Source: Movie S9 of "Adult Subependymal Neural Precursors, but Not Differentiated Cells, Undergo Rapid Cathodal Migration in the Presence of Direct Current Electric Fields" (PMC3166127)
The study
The authors culture neural precursor cells from the subependyma of adult CD1 mouse forebrain as neurospheres, plate them on Matrigel-coated glass chambers, and use time-lapse imaging to study how cells behave with or without a direct current electric field, and what growth factor signalling does in this.

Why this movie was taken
It is the drug-treated condition. Undifferentiated precursors were plated for 17 hours with EGF, bFGF and heparin; then erlotinib, a blocker of EGF receptor kinase activity (5 µg/mL in DMSO), was added and a 250 mV/mm field was applied. Single panel, greyscale; no fluorescent marker is described. The printed label reads 'EF On (250mV/mm)', with the plus sign at left and the minus sign (cathode) at right. The paper describes a 5× view and one image per minute for 2.5–8 hours; 1 second of video is 15 minutes of real time. No clock or scale bar is visible in the frames supplied.

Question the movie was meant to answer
How do undifferentiated neural precursors behave in the electric field when EGF receptor signalling is blocked?

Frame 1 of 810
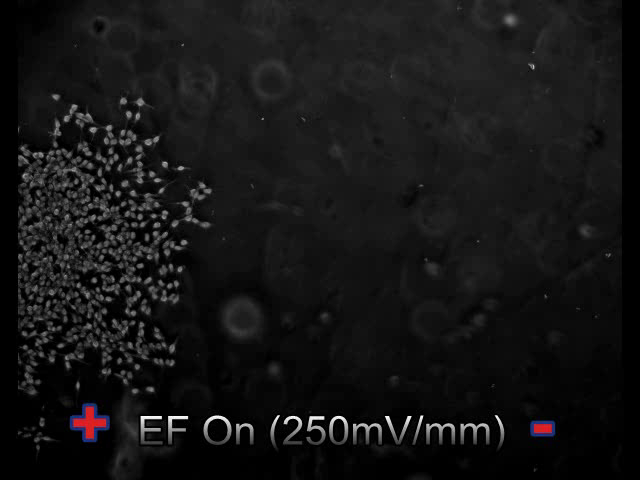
A neurosphere of adult mouse forebrain precursors has attached to Matrigel and flattened into a colony. Its cells are crowded in the middle and looser at the rim, as expected if they crawled outward during the 17 hours with EGF, bFGF and heparin. Most cell bodies are compact and oval, and many at the rim extend one or two thin processes. Some still touch, forming short chains that lead out onto bare matrix, so they are attached and polarised, and they look healthy despite the drug.

Such precursors normally crawl by protruding a leading process, gripping laminin-rich matrix through integrins and pulling the soma forward by actomyosin contraction. In other work, undifferentiated precursors in a direct current field migrate toward the cathode. In epithelial cells, EGF receptors can redistribute to the cathodal side and bias protrusion there. EGF signalling also promotes motility in general.

Erlotinib blocks the receptor's kinase, while bFGF signalling should be largely spared. The test is therefore whether cells lose speed, direction or both. The cathode-facing ground is almost empty, so any advance will be easy to see. The few cells protruding that way now are not evidence of guidance, because a single frame shows no movement and the colony's anodal side is out of view.

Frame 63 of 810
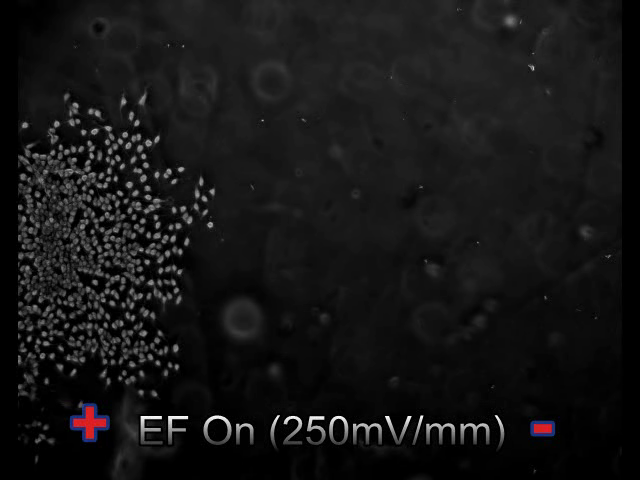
The precursors pull in their processes and round up, while the colony gains almost no ground toward the cathode. Retraction comes early: rim cells that had thin extensions become compact ovals. A leading cell that had been stretched toward the cathode turns into a smooth, bright-edged ball and stays in place. The cathodal front has moved by less than about one cell diameter, although a few flank cells shift farther. Some rim cells keep or form processes pointing across the field, so protrusion isn't abolished.

Losing EGF receptor kinase activity could weaken PI3K and Rac-driven actin assembly at leading edges, letting actomyosin tension draw processes in. The shape change need not come from the drug, however: in the same study's untreated culture without a field, precursors also become compact early in the recording, so handling or the start of imaging may be enough. Widespread killing is unlikely, since most cells remain attached and intact. The single round leader could be rounding for division or losing adhesion. What stands out more is the small displacement, averaging well under a cell length across the colony, but it is too early to judge direction.

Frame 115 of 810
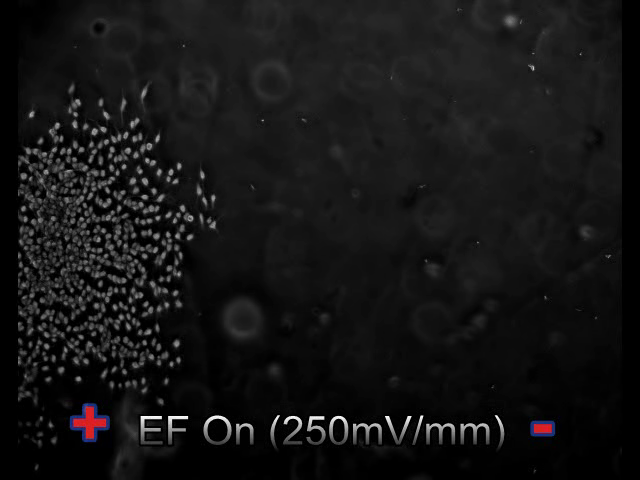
The precursors begin to turn their long axes across the field while converting little of their process remodelling into cathodal travel. Random at the start, orientation is now clearly biased perpendicular to the field at the cathodal rim and on both flanks. Flank edges run along the field and the cathodal edge runs across it, so lying along a free edge can't explain both; a direct response of the cytoskeleton to the field is likelier. In lung cancer cells, a similar field produces perpendicular alignment within two hours [PMC3739739].

The rounded leader spreads again almost where it stood, becoming angular and extending fine processes, some toward the cathode. A neighbour slides up against it, but it does not split, which makes permanent detachment, death or completed division less likely. The cells can evidently rebuild protrusions and adhesions under the drug, perhaps through bFGF and integrin signalling. A cell just behind the front rounds into a bright-edged ball and stays so, perhaps entering mitosis.

Rim cells on the two flanks creep outward by a fraction of a cell length on average, a few by about one, while the cathodal front hardly moves. This outward drift looks more like radial dispersal than guidance.

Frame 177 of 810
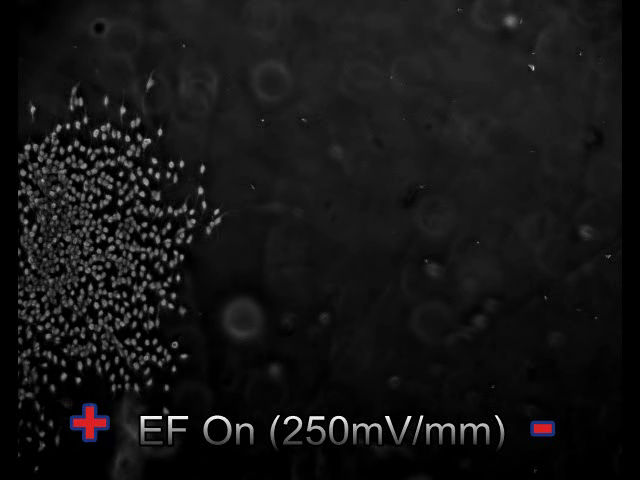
The precursors divide and turn over their contacts without sustained travel toward the cathode. The round, bright-edged cell just behind the front, spherical since the previous interval, splits cleanly into two daughters, which move apart, dim and re-grip the matrix. Its rounding was therefore mitotic. Cell-cycle progression continues with EGF receptor kinase blocked, either because the cell was already committed or because bFGF signalling suffices.

The foremost cells become more oblique and send fine processes cathodally, yet their somata gain at most about a cell length. A neighbouring outlier slides across the field to join the leader, so that two cells now lie end to end at the very front. The highest outlier shortens into a compact oval, but rim and flank cells as a population stay aligned across the field, so that orientation persists even as individuals change shape. Other cells round up or stay round elsewhere on the rim; division can't be settled for each of them.

A few flank cells also creep outward, away from the field axis. Contractility and protrusion remain active, but individual extensions aren't reinforced into persistent crawling. The cathode-pointing processes could reflect weak field sensing, or simply the free matrix ahead.

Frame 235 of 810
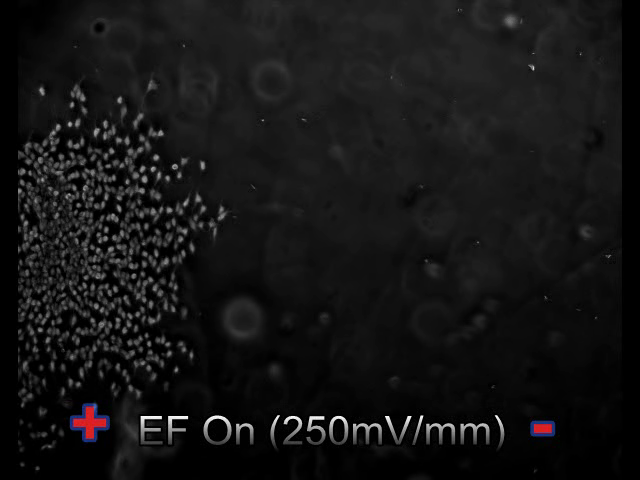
The precursors are re-spreading, dividing and probing the matrix, but still not turning this into cathodal migration. The foremost cells become angular and send out several fine processes, some along the field and some across it or backward, while their somata advance by less than about a cell length. Cells just behind them also elongate, mostly across the field. This multipolar shape suggests competing protrusions rather than one dominant leading edge, perhaps because blocked EGF receptor signalling no longer reinforces Rac and PI3K activity on one side.

On the lower rim, a bright-edged cell stays spherical for much of the interval, then splits into a joined pair whose halves draw apart and dim as they re-spread. That is a completed division. Another rounds up near the upper front and stays round, with no daughter pair visible.

Motility also persists: one upper-flank outlier moves outward by two or three cell lengths, mostly across the field. The early retraction therefore looks partly reversible, whereas directional persistence has not returned. That favours a guidance or polarity defect alongside slow crawling, though a cut in overall motility isn't excluded.

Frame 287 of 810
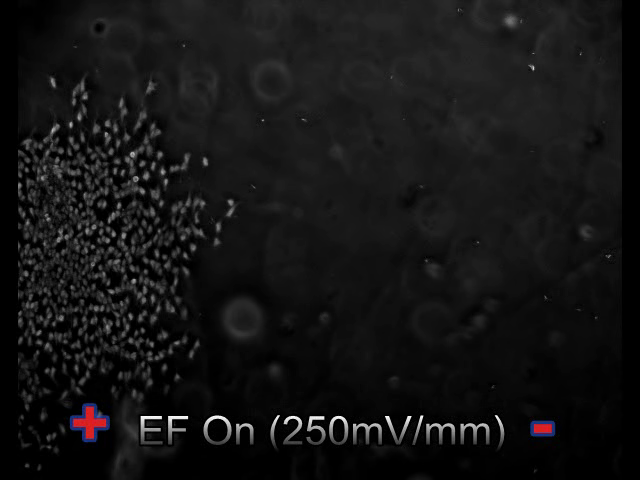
The precursors continue to divide and disperse locally under EGF receptor blockade, while the colony advances toward the cathode by only a small fraction of a cell length. The round cell near the upper front elongates into a bright, closely joined pair, which then dims and re-spreads against its neighbours, so it was in mitosis. Other bright, round cells among the crowded precursors may also be mitotic, although their daughters are not clear. Ongoing division could reflect cells already committed to mitosis, or bFGF signalling.

The small group at the very front separates. Its leading pair, two cells lying end to end, gains about one cell length toward the cathode, while two companions are left behind, spaced out across the field. An upper-flank outlier moves about two cell lengths, both outward and cathodally, and nearby cells extend thin processes onto open matrix. Crawling and contact release thus still work, probably through integrin and actomyosin activity. The modest cathodal component could be residual guidance, but most of the rim barely shifts, so local dispersal fits equally well.

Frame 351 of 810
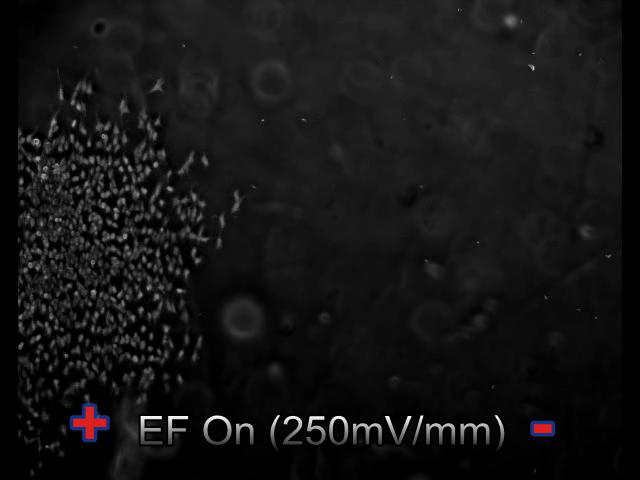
The foremost precursors stay polarised but stretch mostly across the field, so they reshape more than they travel. The two cells at the very front remain end to end, the rear one sending a fine process cathodally, and both somata gain less than about a cell length. Their two companions also become slender and near-perpendicular to the field, as do many rim, flank and interior cells. This is now a colony-wide orientation. It holds where the free edge runs along the field as well as where it runs across it, so the field itself is the likeliest organiser, and the response does not seem to need EGF receptor kinase.

On the upper flank, one outlier becomes broad and multipolar almost in place, while another drifts back toward the colony and slightly cathodally, trailing a long thin process outward. Protrusion and soma movement are therefore poorly coupled.

Of two round cells near the upper front, one splits into a close pair that re-spreads, a clear division. The other brightens, lengthens and loses its bright outline, which could also be division. Others round up deeper in the colony. The cathodal front barely moves, which favours weak persistence over loss of viability.

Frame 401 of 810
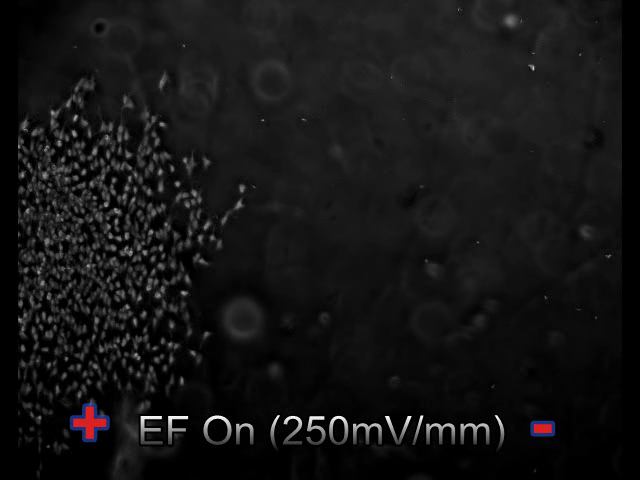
The precursors crawl faster than before and rebuild contacts with one another. Typical displacement is about a third larger than over a comparable stretch earlier, so the cells are recovering motility under the drug. Rim cells drift cathodally by about a quarter of a cell length on average, but flank cells move outward across the field by as much, which fits expansion in all visible directions.

The two foremost cells, previously end to end, draw apart, mainly across the field. The first gains about half a cell length cathodally and the second less. The companion behind lengthens and sends a process forward to meet the second cell, turning scattered cells into an oblique chain, while nearby rim cells creep forward and narrow the gap.

On the upper flank, separate outliers also line up into a chain leading back to the colony, while one further along moves slightly outward. Neural precursors commonly migrate in chains held by cell adhesion, so contact may be restraining the leaders or guiding followers. Small cell-free spaces open within the colony as neighbours shift, and several bright, round cells there dim, probably by re-spreading or finishing mitosis.

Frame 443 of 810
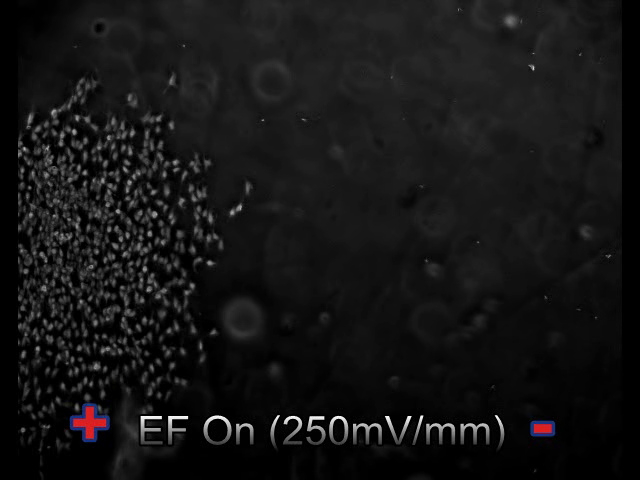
The trailing companion releases the colony and pulls itself up against the cell ahead. It stays stretched as a rod between them for most of the interval, then draws in its rear process. Its soma moves about one cell length cathodally until it abuts its neighbour as a bright, two-lobed body, leaving bare matrix behind. The two lobes are two touching cells, since two somata were already visible in the chain; they are not a division. Slow tension followed by quick shortening suggests that actomyosin overcame the trailing adhesion, so crawling toward a neighbour still works with EGF receptor kinase blocked. The foremost cell enlarges and lengthens across the field and gains just over half a cell length.

Many rim cells on the front, and the upper-flank outlier, shift toward the cathode by up to about one cell length, while another flank cell rounds up. Flank cells move outward across the field at a similar average pace, though. A slight cathodal bias may survive, but expansion into open matrix would look much the same, and the colony's anodal edge is out of view.

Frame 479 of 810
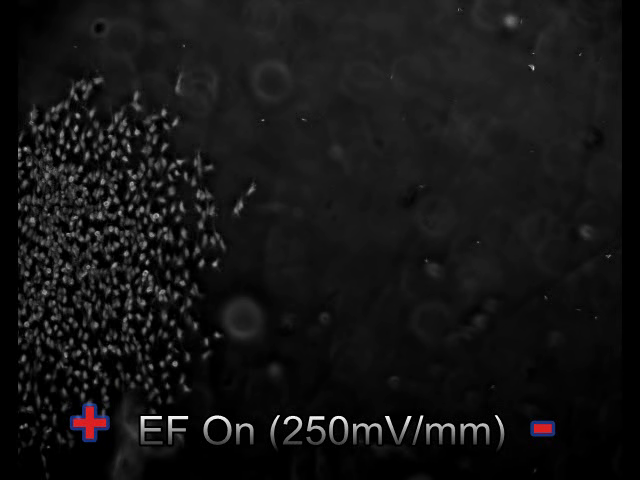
The precursors at the very front re-spread and reach for each other again, so the contraction that broke their bridge to the colony was reversible. The two compact cells behind the leader stay bright and pressed together for about half the interval, then dim and lengthen end to end, extending fine processes, with a constriction still marking the boundary between them. They and the leader now form an oblique line, each having gained under half a cell length cathodally.

The upper-flank outlier moves about one cell length toward the cathode while stretching mainly across the field, and the nearby rounded flank cell re-spreads. Many rim cells also edge cathodally by a fraction of a cell length, while fixed debris stays put, so this isn't stage drift. Flank cells creep outward just as quickly. A shared slow bias toward the cathode is possible, perhaps through field-sensing pathways that don't need EGF receptor kinase, but dispersal from the crowded colony explains the equal spread along and across the field more simply. Several round, bright cells persist inside the colony without clear daughters.

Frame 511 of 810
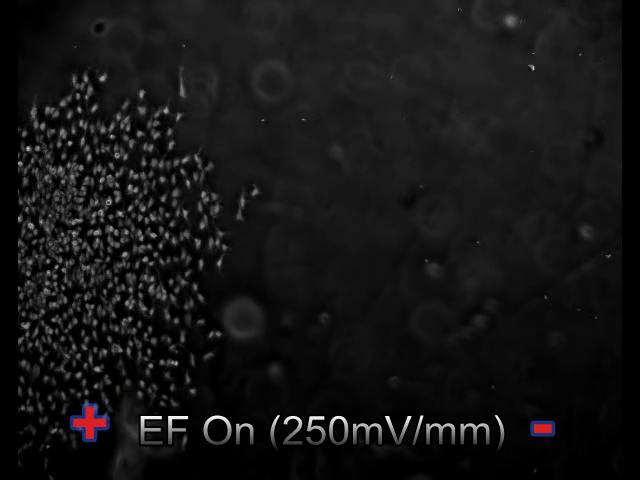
The precursors keep edging toward the cathode without breaking into sustained migration, and each cell spends most of its effort on reshaping. At the very front, the leading soma draws up into a compact, angular body with short processes and gains about half a cell length. The two cells behind it stretch out end to end, nearly perpendicular to the field, and look almost like one long cell. The upper-flank outlier likewise becomes a slender spindle across the field, almost in place. Perpendicular alignment is the prevailing orientation of rim, flank and interior cells, and blocked EGF receptor kinase doesn't abolish it.

Several upper-flank cells move both outward and cathodally, so spreading and weak guidance still can't be separated. Inside the colony, in a cluster of round, bright cells, one splits into a close pair that then dims among its neighbours; the rest of the cluster dims too, by re-spreading or after division. Proliferation thus continues while directed travel stays weak.

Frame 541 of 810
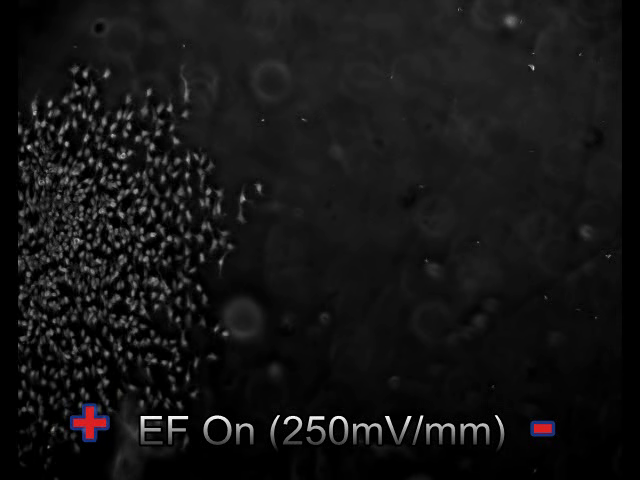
The foremost precursors still creep rather than migrate: the leader's compact soma gains roughly half a cell length toward the cathode. The two cells behind it, stretched end to end, stay almost in place. The nearer one becomes angular, with a fine, curved process arching up toward the leader and another probing cathodally, so contact is being drawn out as the somata separate. The leader seems able to pull its soma forward, but each step remains short.

On the upper flank, the spindle-shaped outlier keeps a long thin process pointing away from the colony, while a rim cell moves up to about one cell length cathodally to lie at its base, rebuilding a short chain. A cell on the lower rim makes a similar cathodal step. The outermost upper-flank cells spread apart as they move outward, however, which fits dispersal. A weak cathodal bias therefore remains possible, without coordinated guidance.

Within the colony, one round, bright cell becomes a close pair, probably dividing, while others dim, consistent with re-spreading. EGF receptor blockade has stopped neither proliferation nor shape change.

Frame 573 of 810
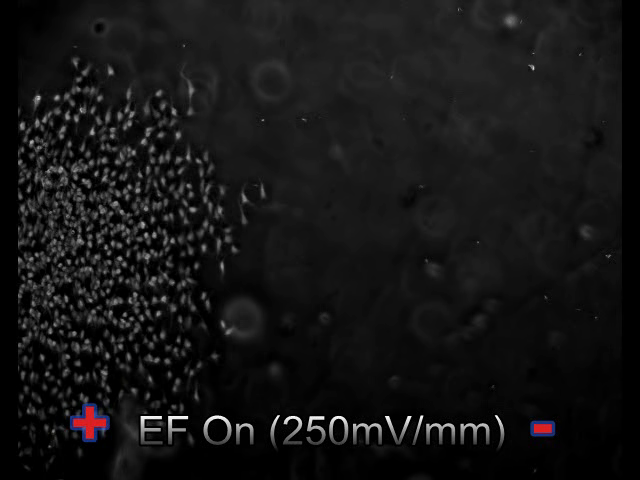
The leading precursor switches back from compact to stretched, so the front again spends its effort on shape rather than distance. Its soma lengthens across the field and gains less than half a cell length cathodally. The nearer of the two cells behind it stays anchored, its fine curved process still reaching toward the leader. Its companion below trails a thinning neck back to it, so the two are coming apart. Repeated compaction and re-stretching suggests that protrusions form and grip but aren't maintained on the cathodal side, as expected if EGF receptor kinase normally stabilises a leading edge.

The upper-flank spindle moves about one cell length cathodally while staying perpendicular to the field, so its body axis and its drift are uncoupled. A few nearby rim cells take similar steps, while the outermost ones creep outward, keeping weak guidance and dispersal both possible.

Inside the colony toward the anode, precursors gather into a ring around a small space, probably by local contact and sorting. The bright pair in the upper interior dims, consistent with re-spreading, possibly after division. The cells remain active, but the front advances only slowly.

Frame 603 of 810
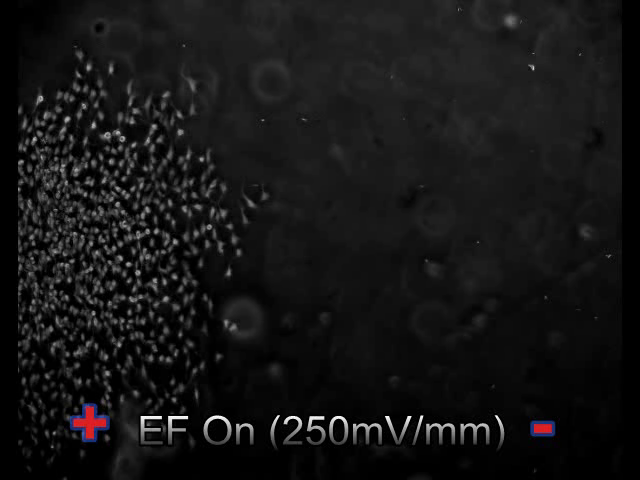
The cell behind the leading precursor starts to move on its own. It detaches from its companion below, turns from perpendicular to oblique and gains over half a cell length toward the cathode, while the companion stays where it was. The leader shortens from a stretched to a compact form with little gain, its shape still cycling faster than it travels, as if its protrusions lack reinforcement.

Rim precursors keep the slow cathodal drift of the last several intervals, averaging about a quarter of a cell length here, and none breaks into sustained migration. Cells deeper in the colony drift the same way but less. That breadth is compatible with weak residual guidance under EGF receptor blockade, but expansion onto free matrix remains possible, as the flanks also keep moving outward.

In the upper interior, precursors round up into a tight group of bright cells, which becomes three distinct spheres. Mitosis could explain some of them, but no clean split is visible. Another cell near the front rounds up and stays round without daughters. The ring of precursors toward the anode loosens, so my suggestion of sorting was probably too strong; it was a transient arrangement.

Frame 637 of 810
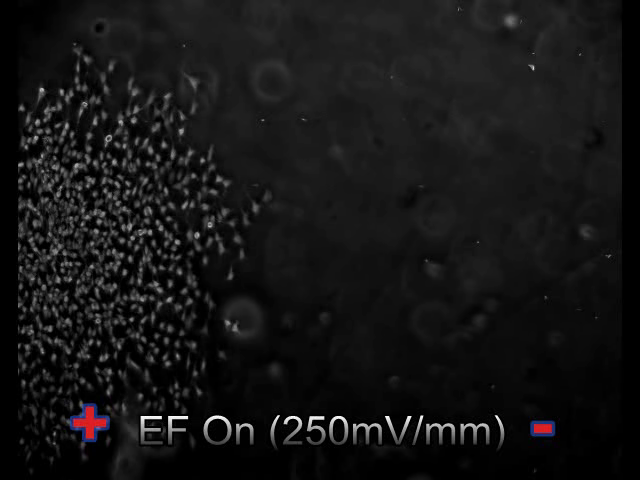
The second precursor at the front, now free of its companion below, keeps closing on the leader. Its soma becomes more compact and gains roughly half a cell length toward the cathode, while the leader gains less and the companion doesn't move. The three form a short oblique line. The second cell was probably held by adhesion rather than unable to contract. Travel along an existing contact may be easier than pioneering bare matrix when EGF receptor kinase is blocked, though this could also be chance timing.

Some upper-front rim cells edge cathodally by a fraction of a cell length. The outermost upper-flank cells instead creep outward, across the field, so weak guidance and dispersal still overlap.

Of the three bright spheres in the upper interior, one divides early in the interval into a close pair, whose halves then dim as they re-spread. Another loses its bright outline, and the third stays round. The round cell near the front also persists, lengthening slightly without separate daughters, as a neighbour rounds up and brightens. Prolonged rounding there is probably a cell still in mitosis.

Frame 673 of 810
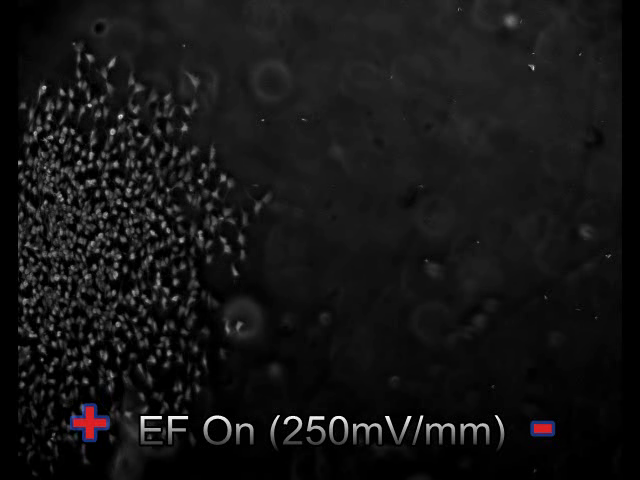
The precursors complete divisions near the cathodal front while crawling there stays slow. Of the two round, bright cells behind the leading group, the one that has been round longest splits first into a close pair, which then dims and flattens among its neighbours. The one that brightened more recently stays spherical until late in the interval, then also becomes a pair whose halves draw apart and lose their bright outlines. Both were round for roughly 40 to 50 frames before splitting, as other dividing cells here have been, so this is an ordinary mitotic sequence rather than poor adhesion. Cell-cycle progression thus continues under EGF receptor blockade, probably supported by bFGF if the medium still contains it, and the newly divided cells can re-grip the matrix.

Two other cells in the upper interior remain round without daughters. At the very front, the leader stretches obliquely and its partner stays close behind, but neither gains appreciable ground. Rim cells as a group edge cathodally by about a quarter of a cell length. Division and directed travel therefore appear separable here, with weak guidance still indistinguishable from expansion.

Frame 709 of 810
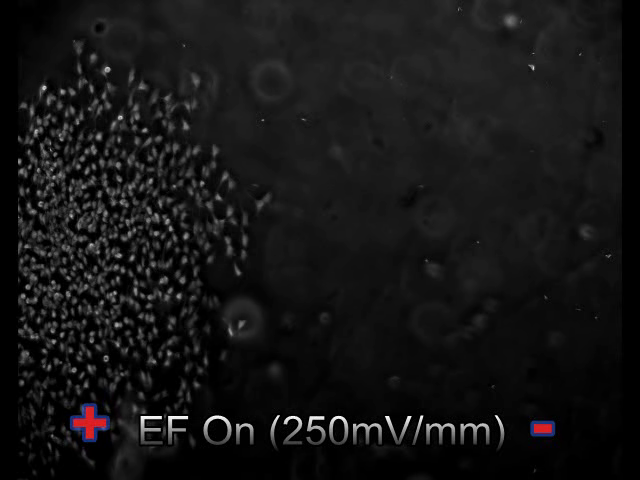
The foremost precursors still reshape without travelling. The leader shortens from an oblique stretch into a compact, angular body with short cathodal processes, while its partner stays close behind, and neither gains appreciable ground. Several rim cells, including one on the upper flank, edge cathodally by at most about half a cell length. After so many short-lived shape changes, a failure to sustain one leading edge still seems the best reading.

Further out on the upper flank, an elongated precursor quickly draws in its processes, pulls back slightly toward the colony and becomes a bright sphere that persists. It could be entering mitosis or losing adhesion, since no daughters are visible yet. Of the two round cells in the upper interior, one brightens, lengthens and then loses its bright outline, which fits division or re-spreading. The other stays round. A close bright pair behind the front may be another division. Cell cycling and contractility thus appear to outlast directed travel under EGF receptor blockade.

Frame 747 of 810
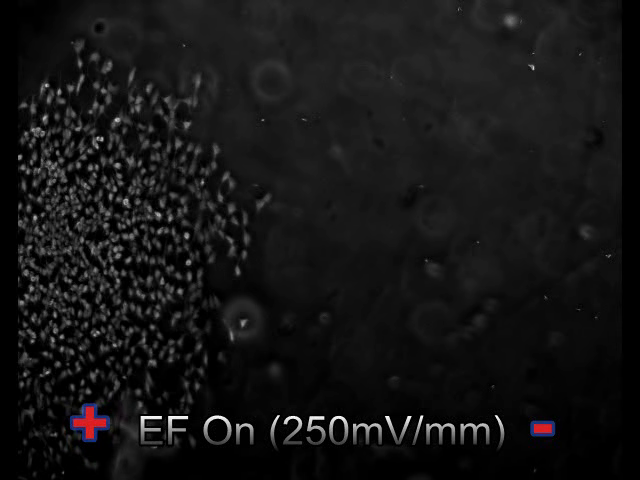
The precursors keep dividing while the leading pair at the cathodal front stalls. The sphere on the outer upper flank, which I had left open between mitosis and lost adhesion, splits into a close pair. The pair then dims and broadens in place, so its progeny are re-gripping the matrix. In the upper interior, another precursor rounds up, stays spherical for much of the interval and then splits into a bright, closely joined pair. Two more cells just behind the front round up one after the other without visible daughters, and a tight cluster of bright cells appears nearer the anode, so some of these may also be mitotic.

The leader and its partner change little and gain no clear ground. Elsewhere the colony still creeps: rim cells shift cathodally by a fraction of a cell length, somewhat more slowly than in recent intervals, and flank cells move outward by a similar amount. Mitotic rounding therefore still works with EGF receptor kinase blocked, probably supported by bFGF, and slow expansion continues without a cathodal exodus.

